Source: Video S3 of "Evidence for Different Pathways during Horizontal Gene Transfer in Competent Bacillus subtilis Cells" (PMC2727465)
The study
Bacillus subtilis cells that become competent take up DNA from outside as single strands, through an uptake machinery at a cell pole. The authors use genetics, biochemistry and fluorescent fusions to ask what recombination proteins do when different kinds of DNA enter.

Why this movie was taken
RecA is the protein that pairs incoming DNA with the chromosome. Earlier work had seen GFP-RecA as spots at the pole or as elongated structures called threads after DNA was added; this movie follows them over time. The cells were grown to competence and carry a functional GFP-RecA fusion (xylose-inducible, at the amy locus) in place of normal RecA. Chromosomal DNA was added, and the caption gives 15 min after addition for this cell. Bright signal in the greyscale image is GFP-RecA. It is a single small panel, by fluorescence microscopy on an agarose pad, at 1 min intervals. No clock or scale bar is visible in the frames supplied, and no membrane-stain frame is mentioned for this movie, so the cell outline and poles may not be identifiable.

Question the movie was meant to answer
What do the shape, length and position of the GFP-RecA signal do over time after DNA is added?

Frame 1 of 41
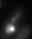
A competent *Bacillus subtilis* cell imports DNA through machinery clustered mainly at a pole. In earlier work, a pseudopilus and the receptor ComEA captured duplex DNA, one strand was degraded, and the other passed through the ComEC channel. Inside, single-strand-binding proteins and loaders such as DprA protect that strand and help RecA, an ATP-dependent recombinase, polymerise on it. The RecA filament then searches the chromosome for a matching sequence and starts strand exchange. This cell received chromosomal DNA, which offers such matches, and its only RecA is the functional GFP fusion, so the movie can test whether RecA stays where DNA enters or extends as a thread through the cell.

At the start, about 15 min after DNA addition, most of the GFP-RecA is concentrated in one intense, compact focus, with a dimmer shoulder beside it. A much weaker, slightly uneven band runs away from it, so RecA is already distributed asymmetrically. The focus is probably RecA gathered at or near an entry pole, but no membrane marker confirms this. The band could be an early or thin thread, or diffuse RecA in the cell body. RecA assembled on damaged chromosomal DNA, or a fusion aggregate, could also make a focus; one frame cannot separate these.

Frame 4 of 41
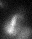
RecA no longer appears mainly in one compact assembly: over about 3 min the dominant focus weakens, returns slightly farther from its dim shoulder, then is lost, leaving an elongated, uneven GFP-RecA structure. Its narrow distal part stands out from a fainter haze, so the earlier band is probably a real thread rather than just diffuse RecA.

The thread was already partly visible beside the focus, and measured against the neighbouring cell it stays near twice that cell's brightness throughout. Its apparent brightening is therefore contrast rescaling once the focus is gone, and new growth is not shown. The neighbouring cell loses its edge in both minutes when the focus fades, and the total RecA signal falls much less than the focus peak does. The focus has therefore most likely blurred as the field left the focal plane. RecA leaving the focus through ATP-hydrolysis-linked disassembly remains possible, but is not needed to explain the change. The sideways shift of the focus argues against a rigidly anchored polar cluster, although cell movement could contribute.

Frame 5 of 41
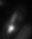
RecA is again concentrated in one compact assembly at the base of the thread, only 1 min after that focus was lost, while the thread still runs away from it with much the same path and length. The two forms therefore coexist, and the focus was not simply spent to build the thread. That weakens my earlier suggestion of disassembly feeding the filament: a brief excursion out of the focal plane now looks the simpler explanation. Rapid dispersal and reassembly of RecA at the same site remains possible.

The thread looks dimmer, but so do the surrounding haze and the neighbouring signal, as expected from display rescaling around a bright focus, so RecA loss from it is not shown. The focus keeps its shoulder on the side away from the thread. One reading is a RecA reservoir or loading site near DNA entry, with a filament extending from it into the cell, but neither the pole nor the DNA is marked here.

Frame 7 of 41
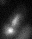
GFP-RecA now looks like two dense regions joined by a narrow bridge: a compact focus and a shorter-looking thread segment. The bridge stands out less over these 2 min, but it stays brighter than the neighbouring cell and carries about two-thirds of the thread's peak signal, so this is a thin stretch rather than a break. RecA may have turned over along the bridge or the DNA there may have moved, but a slight tilt out of focus could also thin it.

The focus spreads and shifts a little away from the thread, but the neighbouring cell moves in much the same direction, so drift accounts for most of that shift. Relative to the neighbour, the focus loses nearly half of its peak brightness while the thread rises only slightly. The neighbouring cell's edge softens by the second minute and the total RecA signal falls by only about a tenth, so defocus probably explains much of the dimming. Some RecA may have left the focus, but there is no evidence that it joined the thread.

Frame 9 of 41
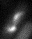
GFP-RecA remains in two main assemblies joined by a bridge. The bridge persists through the first minute and thins in the second as the dense regions move apart, although it stays brighter than the neighbouring cell.

The focus spreads into a short, lobed body, with most RecA now on the side nearest the thread. This suggests neighbouring clusters that exchange RecA or move relative to each other.

In the second minute, the dense part of the thread lies clearly farther from the focus, while its far end reaches outward and curves. The neighbouring cell moves the same way, so much of the thread's outward movement is drift. With that drift removed, the thread goes slightly outward and the focus slightly inward, so both contribute to the separation. RecA may be redistributing along the filament, or the filament may be sliding or bending with its DNA. The structure keeps much the same overall length, so net growth is not established, and the thread's brightening again largely matches that of the neighbouring signal.

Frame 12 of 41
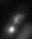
GFP-RecA consolidates at the base while the thread loses its sharp form. Within the first minute, the lobed body gathers into one main focus with a weak residual shoulder; by the second it is a single compact spot, and it remains so. Its neighbouring clusters may have merged, or one may have lost RecA or left the focal plane.

The thread changes in two steps. It first becomes a narrow filament whose dense part lies closer to the focus. It then abruptly becomes broad and dim, with its centre farther out again, and ends as a blurred segment with a bent far part. The spacing of the two assemblies therefore swings back and forth without a sustained advance. The thread dims more than the neighbouring signal, so rescaling alone does not explain the change.

RecA may be leaving the filament, or a bundle may be loosening as its DNA moves. Tilt out of focus could also blur it while the base stays sharp, so disassembly, or transfer of RecA to the focus, is not established.

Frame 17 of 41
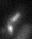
The thread was not dismantled: GFP-RecA is again a sharp, elongated structure within a minute of its blurred state, so disassembly now looks an unlikely explanation for that earlier dimming.

RecA's apparent distribution then swings between the two assemblies. The base focus first stretches toward the thread, then fades to a diffuse body while the thread's near end becomes the brightest spot, with a straight tail beyond it. One minute later the base is compact and dominant again. The neighbouring signal changes little during the base's fading, so rescaling alone does not explain it. RecA could be exchanging between the assemblies, but the base blurs while the thread sharpens, the reverse of before, so tilt through the focal plane may account for much of it.

A faint, bowed bridge then reconnects them, and the thread becomes more even along its length. This supports a continuous but unevenly loaded RecA structure, perhaps bending around the nucleoid or along the cell edge. Its far end shows no sustained advance.

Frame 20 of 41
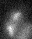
For two minutes GFP-RecA looks more evenly shared along one elongated, gently bent structure, mainly because the base loses its dominance. Measured against the dim neighbouring cell, the base weakens by about a fifth while the thread holds nearly the same brightness and the bridge gains very little. The near match between base and thread therefore does not show RecA loading onto the thread. The base also stretches along the same axis with a dim tail on its far side. RecA there may be spreading out or exchanging with the cytoplasm, or the base may be leaving the focal plane. The thread's far end stays roughly in place, so there is no lengthening either.

In the last minute both assemblies turn diffuse and grainy together, and haze fills the space between the cells. The neighbour also loses its edge, which points to defocus of the whole field plus rescaling of a weaker signal, with bleaching possible. RecA disassembly is therefore not shown: the base and a broad remnant of the thread persist in place.

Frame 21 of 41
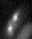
GFP-RecA has kept both of its assemblies: within a minute the compact base focus and the elongated thread segment are sharp again on the same axis. The neighbouring cell regains its edge and the haze between the cells clears at the same time. This supports defocus of the whole field, rather than RecA disassembly, as the cause of the previous minute's diffuse appearance.

RecA is densest at the base and in a short, thick part of the thread, which tapers away from the base. A dim, broad bridge still links them, and the base keeps its faint tail on the far side. The bridge is wider and less defined than the thread, so it could hold sparsely loaded or several loose filaments, or simply unassembled RecA in the cytoplasm. The thread's dense part lies slightly nearer the base, but refocusing could account for that, and its far end shows no clear growth. RecA is probably held on persistent DNA substrates, though the DNA is unmarked.

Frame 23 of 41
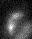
GFP-RecA spreads along its existing track without its two assemblies moving apart. In the first minute the base stretches into a short rod as RecA signal rises slightly in its former far-side tail, and the thread's densest part matches it, with a longer taper beyond. Relative to the neighbouring cell, which stays sharp, the base and the thread both weaken a little, so RecA at the base has probably spread along its axis rather than increased. Clusters there aligning or tilting in the focal plane could look the same.

In the second minute the thread becomes broad and dim, while the base stays dense. The structure now forms an arc, its far part bent toward the neighbouring cell. That neighbour blurs too and haze fills the gap, so defocus and rescaling again explain much of the dimming, and RecA loss is not shown. The stronger bend could reflect a flexible filament following the nucleoid or cell edge, though blurring could exaggerate it. The near-constant spacing of the assemblies gives no sign of RecA travelling between them.

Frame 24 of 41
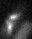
GFP-RecA condenses again into two dense assemblies of nearly equal brightness, so the thread was not losing its RecA when it looked broad and dim a minute ago. The neighbouring cell regains its edge without brightening and the haze clears, so refocusing rather than rescaling probably explains most of this recovery.

The bend survives in this sharper view: the base runs along one axis and the thread turns away toward the neighbouring cell. That supports a truly curved structure, perhaps following the nucleoid or cell edge, rather than a curve created by blur.

The thread's dense part now lies closer to the base, and its visible far end has drawn back, so the near-constant spacing I noted does not hold over this minute. RecA may have shifted along the filament, or its DNA may have slackened or tilted. The base tapers into the dim bridge, with a faint patch beside it, possibly a second, sparsely loaded strand or unassembled RecA.

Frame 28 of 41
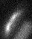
GFP-RecA now forms one nearly continuous thread where there were two assemblies. In the first minute the structure is kinked: the base sends a dim arm away from the neighbouring cell, the thread's outer arm turns toward it, and a small RecA bead sits in the bridge. The bridge then fills, the kinks relax into a single bend, and by the third minute the thread is almost straight, with several dense spots. It ends smoother and gently bowed, densest toward the base.

The neighbouring cell keeps its edge and similar brightness throughout, so defocus or rescaling explains this less well than earlier swings. RecA has probably loaded along the bridging DNA, or loose filaments have aligned into a bundle; in-plane rotation could contribute. This favours one unevenly loaded structure over separate assemblies.

Only a faint extension lies beyond the former outer end, so straightening and filling are clearer than growth. Dim signal flanks the thread on the neighbour's side, perhaps unassembled RecA in the cytoplasm, which would place the thread along one cell edge.

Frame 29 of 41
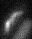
GFP-RecA stays in one curved thread but becomes densest at the base again, so the nearly uniform loading of a minute ago was a passing arrangement. RecA at the base now forms a short, thick rod, while the outer thread dims. The stretch joining them keeps most of the thread's brightness, so they have not separated. The neighbouring cell dims less than the thread, so rescaling alone does not explain the change. RecA may have redistributed toward the base, or the outer thread may have tilted out of focus.

The thread leaves the base at an angle, with a small dark patch between the base and faint signal on the neighbour's side. That faint signal could be a loose, sparsely loaded strand or unassembled RecA. The main structure still reads as one unevenly loaded filament or bundle.

The thread's outer part bends more strongly toward the neighbour, and RecA is clearer where only a faint extension lay before. The neighbouring cell drifts outward too, by enough to explain the small advance of the end, so lengthening is not established.

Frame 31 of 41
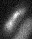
GFP-RecA evens out along a single thread, and then the base loosens while the outer part stays compact. In the first minute the base stretches out and gives up its dominance and the outer thread sharpens and brightens, leaving a gently bowed band with dense spots toward both ends.

In the second minute RecA at the base becomes a broad, grainy patch around one small bright spot, while the outer segment stays narrow and seems to fork at its end. The patch as a whole holds about as much signal relative to the neighbouring cell as before, so filaments there have probably splayed or tilted out of focus rather than lost RecA. The neighbouring cell keeps a sharp edge, so this is not a blur of the whole field. That cell and the background brighten on screen, so rescaling of a weaker peak exaggerates the graininess. RecA signal reaches farther out, but the base and the neighbour's end shift the same way, so drift explains much of this and growth is not established.

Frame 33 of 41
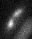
GFP-RecA draws back into two dense assemblies, so the loosened base had not lost its RecA for good. Within the first minute the grainy patch becomes a short, compact rod with one dominant spot. This could be splayed filaments bundling again, or the base returning to the focal plane. The neighbouring cell and background dim, as rescaling to a brighter peak would cause, which probably exaggerates the contrast.

The outer assembly shifts too: its dense part now lies clearly farther from the base and holds that spacing for the second minute. It occupies a stretch that carried only a bead and faint signal before, while the outer limit hardly moves. RecA has therefore probably redistributed, or its DNA slid, within the existing track rather than lengthening it. The apparent fork is gone, so stable branching is unlikely.

The bridge first curves between the assemblies, then fades as the outer segment broadens and dims. Thin RecA loading or tilt could explain this; a break is not established.

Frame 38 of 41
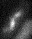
GFP-RecA keeps two linked assemblies that draw closer over five minutes. In the first minute the outer one blurs into grainy haze while the base stays dense. The neighbouring cell also loses contrast, and both assemblies are sharp a minute later, so defocus explains this better than RecA disassembly.

The base then stretches toward the outer assembly, which shortens into a compact body. With field drift removed, each shifts toward the other, so the wider spacing I described earlier was not maintained. The bridge brightens briefly as they approach, then returns to about the neighbouring cell's level, so lasting RecA loading between them is not shown. Sliding, shortening or folding of the underlying DNA could bring them together, as could tilt; the far end shows no net growth.

In the last minute the base swings relative to the thread, making a kink, and the outer part dims. Faint signal appears beyond the base, angled away from the neighbour, where similar weak patches showed briefly before. If it belongs to this cell, it could be a sparsely loaded strand or unassembled RecA, and the base may not lie at the extreme pole; another cell entering focus is possible.

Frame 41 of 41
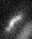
GFP-RecA ends the movie as one continuous, curved thread rather than two assemblies. Within the first minute the kink straightens, RecA signal in the bridge rises by about half, and the outer part brightens to rival the base. The neighbouring cell keeps similar brightness and edge, so RecA loading along shared DNA, or loose filaments aligning into a bundle, is more likely than rescaling alone.

The densest RecA spot now lies nearer the bridge, leaving a tapering tail behind it that persists to the end. With drift allowed for, the tail largely covers ground that the base itself occupied two minutes before, so it is better read as redistribution within the structure than as extension beyond it. The dense spot is then a movable region of the thread, not its fixed end, and an entry-pole focus is less certain.

The thread then bows away from the neighbour in the last minute, as a flexible filament following the nucleoid or cell edge might. Its outer end draws back, partly through field drift, so net growth is unproven. Over 40 minutes RecA persists but is repeatedly rearranged between spots and threads; DNA pairing itself is not visible.

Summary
In competent *B. subtilis*, known work shows single-stranded DNA entering at a pole, where loaders help RecA polymerise on it; the filament then searches the chromosome for a match. Here GFP-RecA begins (0 min, about 15 min after DNA addition) mostly in one intense focus, with a faint band running into the cell. By 3-4 min a thread is clear and coexists with the focus. From 6 to 23 min, RecA occupies two main dense regions, a base and a thread segment, joined by a bridge that thins and refills. Around 25-27 min RecA forms a nearly continuous thread, which stays continuous at 28-30 min while its densest part changes. It returns to two assemblies at 31-32 min, and ends at 40 min as one bowed thread. Several apparent losses, such as at 3, 19 and 33 min, were largely defocus. Each frame is stretched to its own brightest point, so brightness is judged here against the neighbouring cell. RecA therefore persists while its arrangement changes within minutes, probably through redistribution, bundling or DNA movement. Neither the DNA nor strand pairing is visible.

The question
Partly answered. GFP-RecA changes from a dominant focus with a faint band (frame 1) to focus plus thread (frame 5), two assemblies (frames 9, 21, 35), and continuous or bent threads (frames 28, 29, 41). Shape is thus clearly dynamic on a scale of minutes. Length shows no sustained growth: from frame 7 onward the whole structure mostly spans about two widths of the neighbouring cell, slightly less by the end, with short swings that drift, tilt and focus can explain; there is no scale bar. In position, the structure stays along roughly one axis while its dense parts shift and it bends, and much of its apparent travel is field drift shared with the neighbour. Polar origin is not shown, because no pole is marked and the dense base shifts within the structure (frames 38-41).

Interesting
1. The focus falls from about five times the neighbouring cell's brightness to about twice, mostly within the first 15 min, while the thread segment usually stays near twice throughout. RecA leaving the focus may enter the cytoplasm or turn over; a matching gain in the thread is not seen. High confidence in the relative dimming, low in its cause, since focus and bleaching contribute. Unscaled z-stacks and photobleaching of the focus would test this.

2. Two dense regions recur and rejoin through a bridge. They could be two loading sites on one DNA, or overlapping bundles. High confidence in the recurrence, low in the explanation. A sister recording also shows one long thread becoming two assemblies, in what looks like one cell outline. After chromosome breaks, RecA threads in this species remodel within 20 s and their dynamics depend on ATPase activity (PMC9769622), so frames 1 min apart may miss intermediate steps. Faster super-resolution imaging with labelled incoming DNA, and an ATP-hydrolysis-defective RecA, could separate loading from DNA movement.

3. The neighbour shows diffuse signal without a clear focus or thread. It may not be competent or may have taken up no DNA; in earlier work only about 20% of cells grown to competence had polar GFP-RecA (PMC2216020). Because the fusion is xylose-inducible, its expression need not report competence. Moderate confidence in the difference, as focus may hide faint structures. A ComGA or ComK reporter and a no-DNA control would test this.

